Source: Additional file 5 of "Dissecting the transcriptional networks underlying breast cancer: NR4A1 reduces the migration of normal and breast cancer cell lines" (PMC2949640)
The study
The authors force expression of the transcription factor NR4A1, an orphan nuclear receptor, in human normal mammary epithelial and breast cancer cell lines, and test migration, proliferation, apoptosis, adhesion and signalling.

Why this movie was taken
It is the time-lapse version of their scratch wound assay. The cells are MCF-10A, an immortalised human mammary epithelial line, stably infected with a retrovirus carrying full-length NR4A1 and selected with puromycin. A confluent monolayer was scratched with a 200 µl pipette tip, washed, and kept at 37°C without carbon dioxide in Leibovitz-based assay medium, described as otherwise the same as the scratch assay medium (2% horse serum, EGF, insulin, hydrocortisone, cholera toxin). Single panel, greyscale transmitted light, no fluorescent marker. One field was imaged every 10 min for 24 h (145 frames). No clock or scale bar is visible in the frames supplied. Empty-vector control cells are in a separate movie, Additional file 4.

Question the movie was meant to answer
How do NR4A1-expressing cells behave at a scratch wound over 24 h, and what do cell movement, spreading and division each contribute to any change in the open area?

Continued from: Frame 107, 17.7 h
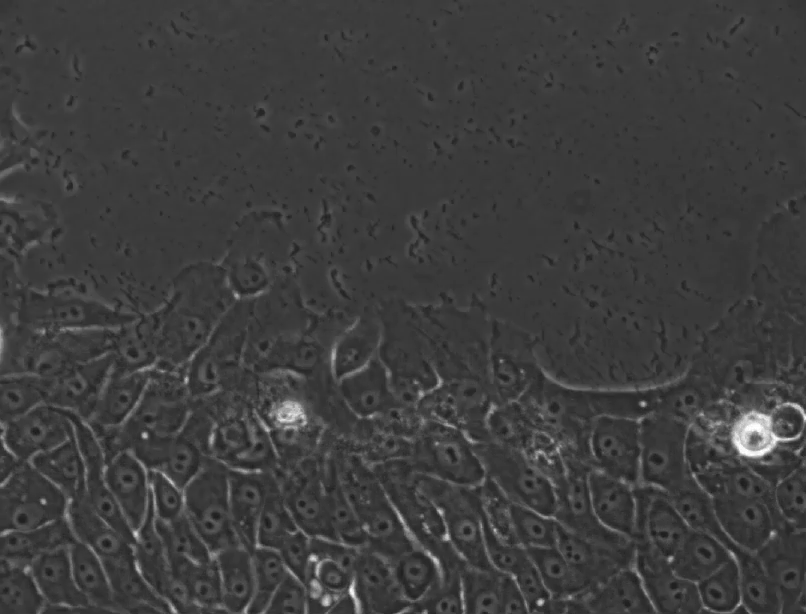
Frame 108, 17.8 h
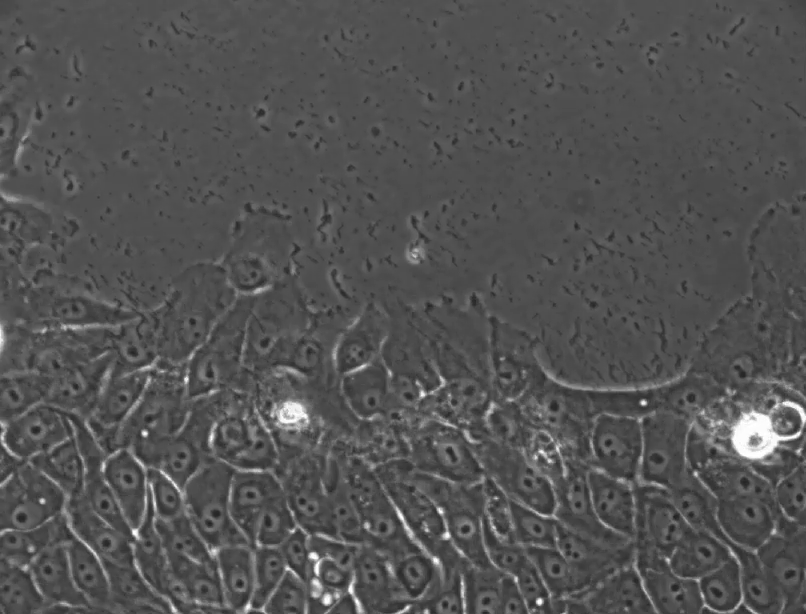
The scattered cells at far left are crawling inward again, while the main sheet mostly consolidates. The upper cell brings its nucleus back into view behind a thick-edged body, so the renewed protrusion is now followed by translocation. The lower cell extends its ragged tip a little further. Their earlier withdrawal was therefore a pause within stop-start motility, probably reflecting adhesions failing and re-forming.

In the left lobe, nuclei creep forward while the leading tip holds. The lens-shaped cell lengthens toward the front around an intact nucleus, again favouring re-spreading over mitosis. The arc gains no clear ground, but a nucleus on its right flank advances by roughly a third of its diameter, and another probable nucleus is now discernible ahead of it. Cell bodies may therefore be following that lamella, although the brighter field helps reveal them.

A small bright body appears on the open surface ahead of the front, probably a fragment or dying cell settling there. I see no division.

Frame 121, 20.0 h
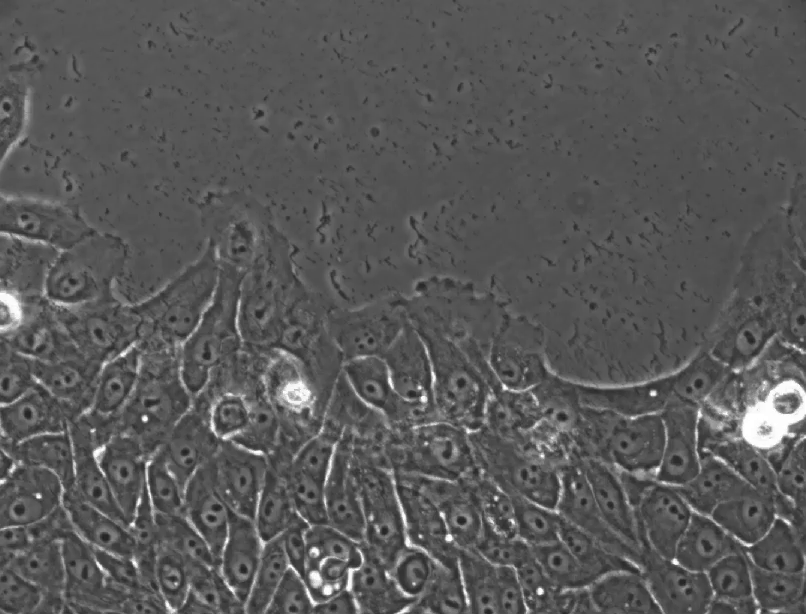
The sheet is crawling forward again everywhere except the taut arc. The left lobe's leading nucleus gains about one nuclear diameter, somewhat more than its tip. Nuclei just behind gain a little less, and deep followers only a fraction. That gradient fits pull passing rearward through junctions rather than a push from dividing cells behind.

At far left, the thick-edged leftmost sheet cell rounds its front, spreads a broad lamella and meets the lower scattered cell, largely closing the gap between them. A smooth concave edge forms between it and the lobe by 19 h, probably another tensed span. The upper scattered cell extends until about 19.3 h, then pulls back its ragged tip.

At the central point, the lens-shaped cell flattens while its neighbour's lamella advances. Right of the arc, a nucleus moves up about one diameter, so bodies do follow that lamella.

The small body ahead of the front is gone by 18.2 h, so it was drifting, not settling. I resolve no division.

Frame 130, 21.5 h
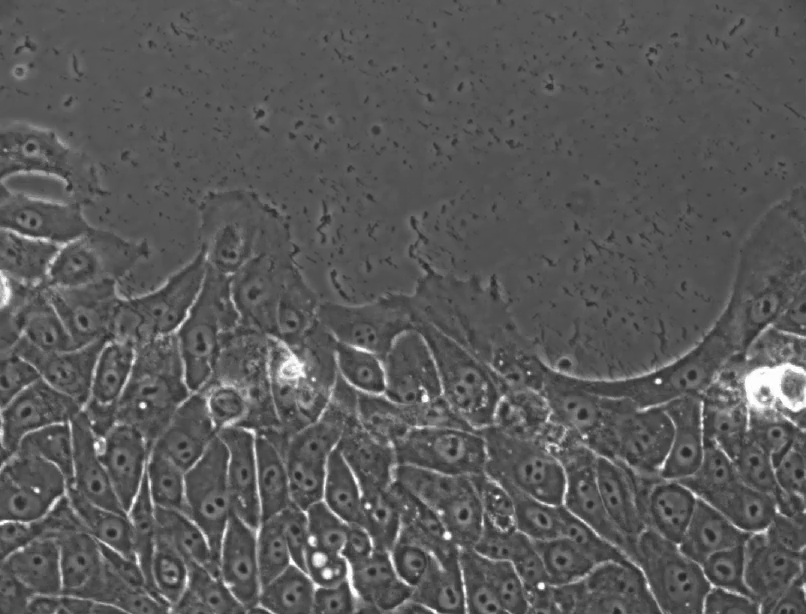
The sheet now gains mostly on its flanks, while the left lobe stalls: its leading nucleus slips back slightly and its tip holds, so crawling there has paused again.

At far left, the upper cell crawls back into the field but then turns toward the lower cell instead of open ground. Their borders meet, enclosing a narrow lens-shaped gap with bright, smooth edges, probably a tensed span being closed by cell movement. The cell below moves its nucleus forward by about a diameter.

To the right of the arc, a nucleus advances about one diameter behind the existing lamella, so translocation is catching up with spreading. The lamella's ragged edge becomes a smooth continuation of the arc by about 21 h, suggesting that tension has again recruited this flank. The arc's base gains only about a quarter of a nuclear diameter.

A second division takes place deep in the sheet near the right side, many rows behind the margin. The follower's nucleolus disappears at 20.3 h, it rounds with condensed chromosomes by 20.5 to 20.7 h, and a bright cleft splits it into two at 20.8 h; both daughters are flattening by 21.5 h. The nearby front advances no faster for it. The bright pair and granular body ride forward, supporting bulk sheet movement rather than completed extrusion.

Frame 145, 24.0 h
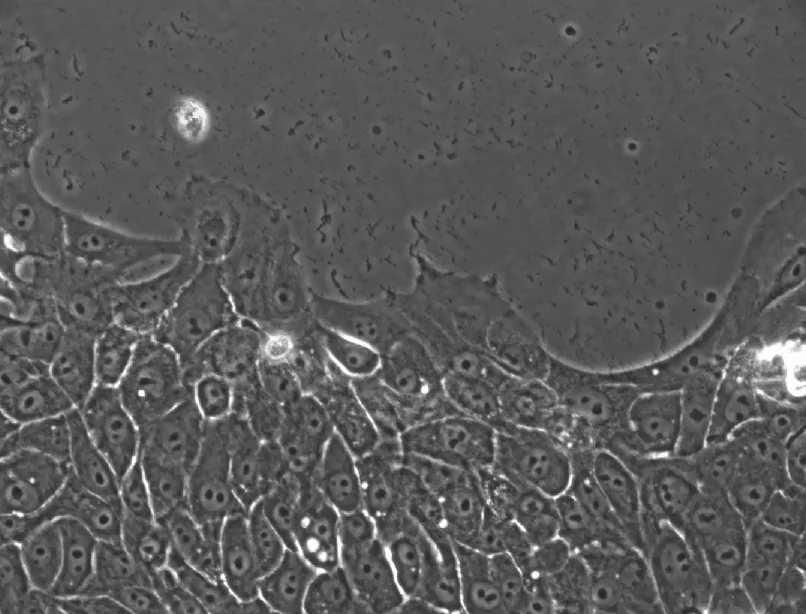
The sheet ends the movie still crawling on its flanks while its middle is held and followers divide behind it. At far left, the cells close their lens-shaped gap by 22.7 h; the upper cell then moves over one nuclear diameter into open ground. A smooth concave edge grows behind it, probably tensed actomyosin. The cell below reaches across to the left lobe, enclosing a new lens-shaped gap, so bridging adds ground too.

The lobe's leading nucleus and tip gain less than a diameter, and the central point hardly moves. The arc's base advances about a third of a diameter, while the nucleus on its right flank gains well over one inside the existing lamella. The granular body condenses into a compact bright ring, probably nearing extrusion.

Three followers divide within the last hour. Behind the left lobe, one loses its nucleolus by 23.0 h, rounds, separates two chromosome plates at 23.3 to 23.5 h and cleaves at 23.7 h. Another, deep below the arc, rounds at 23.5 h and is two cells by 23.8 h; a third at the field's rear right corner separates its plates at 23.3 to 23.5 h and cleaves at 23.7 h. All lie about six or more nuclear diameters behind the front, too far back and too late to have made the advance seen here.

The bright cell ahead of the front appears only at 24.0 h and probably drifted in. Over 24 h, movement and spreading visibly account for the gain, and division adds a few cells in the rear.

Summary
MCF-10A cells filled the open surface as a connected sheet. Edge cells pushed out lamellae, bodies followed, and followers moved up behind, probably pulled through junctions. Spreading dominated the first hours: thin lamellae appeared by 1 h, and nuclei followed by 2 h. By 5 h much of the edge had stalled while bodies caught up, and until about 8 h taut stretches held the middle as the flanks advanced. One taut margin gave way at 9–9.5 h, and crawling lobes then led, with nuclei keeping pace at 11–16 h.

From about 10.8 h a bright, smooth stretch right of centre widened into a concave arc. It travelled with the followers beneath it but lagged behind the lobes to 24 h, probably under actomyosin tension. At far left, a scattered cell recoiled at about 17.2 h and crawled again; later contacts and bridges enclosed small gaps. Five followers divided well behind the edge: one at 7 h, one at 20.8 h and three at 23.3–23.8 h. By 24 h the sheet had covered a little over half of the initially open area in view, without closing it.

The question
This movie answers most of it. Movement contributes most: between 5 and 16.3 h the front gains many nuclear diameters, nuclei follow, and new rows enter view. Spreading starts the advance (1–2 h) and later adds thin zones at the central point (16.3 h) and right flank, which nuclei then occupy (24 h). Division occurs but contributes little: the five mitoses lie about four or more nuclear diameters behind the front, four of them come after most ground was gained, and they add five cells to a field that ends with roughly 90 nuclei. Divisions outside the field are not counted, so a small push from behind is not excluded.

In the empty-vector movie the front moves clearly faster: by 11 h it has advanced about 12 nuclear diameters against about 5 here, and it has covered nearly all of its view by about 13 h. That fits slower migration with forced NR4A1, but it compares one field each, with different residue on the substrate, and NR4A1 level is not visible.

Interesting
1. The taut arc persists for about 13 h between protruding neighbours. It could be a contractile cable that limits protrusion, or an edge merely stretched between faster flanks; its keeping pace with the nuclei beneath it at 13–16 h favours the second. Its smooth shape is certain, its tension probable. Imaging actin and phospho-myosin, then cutting the arc by laser and measuring recoil, would distinguish these.

2. Residue gathers as dark rims on advancing edges (5, 17.7 and 24 h) and is harder to see behind them. Cells may sweep, internalise or simply mask it. The rims are clear; the mechanism is a guess. Labelling laminin-332 and fibronectin before scratching would show its fate and whether it guides the lobes.

3. Four of the five divisions fall in the last 4 h, deep in the sheet. They could mark delayed cell-cycle entry after wounding, or simply the larger number of cells in view by then; with so few events this is a guess. A cell-cycle reporter, a nuclear label and a division blocker, in NR4A1 and empty-vector cells, would test timing and any contribution to closure.

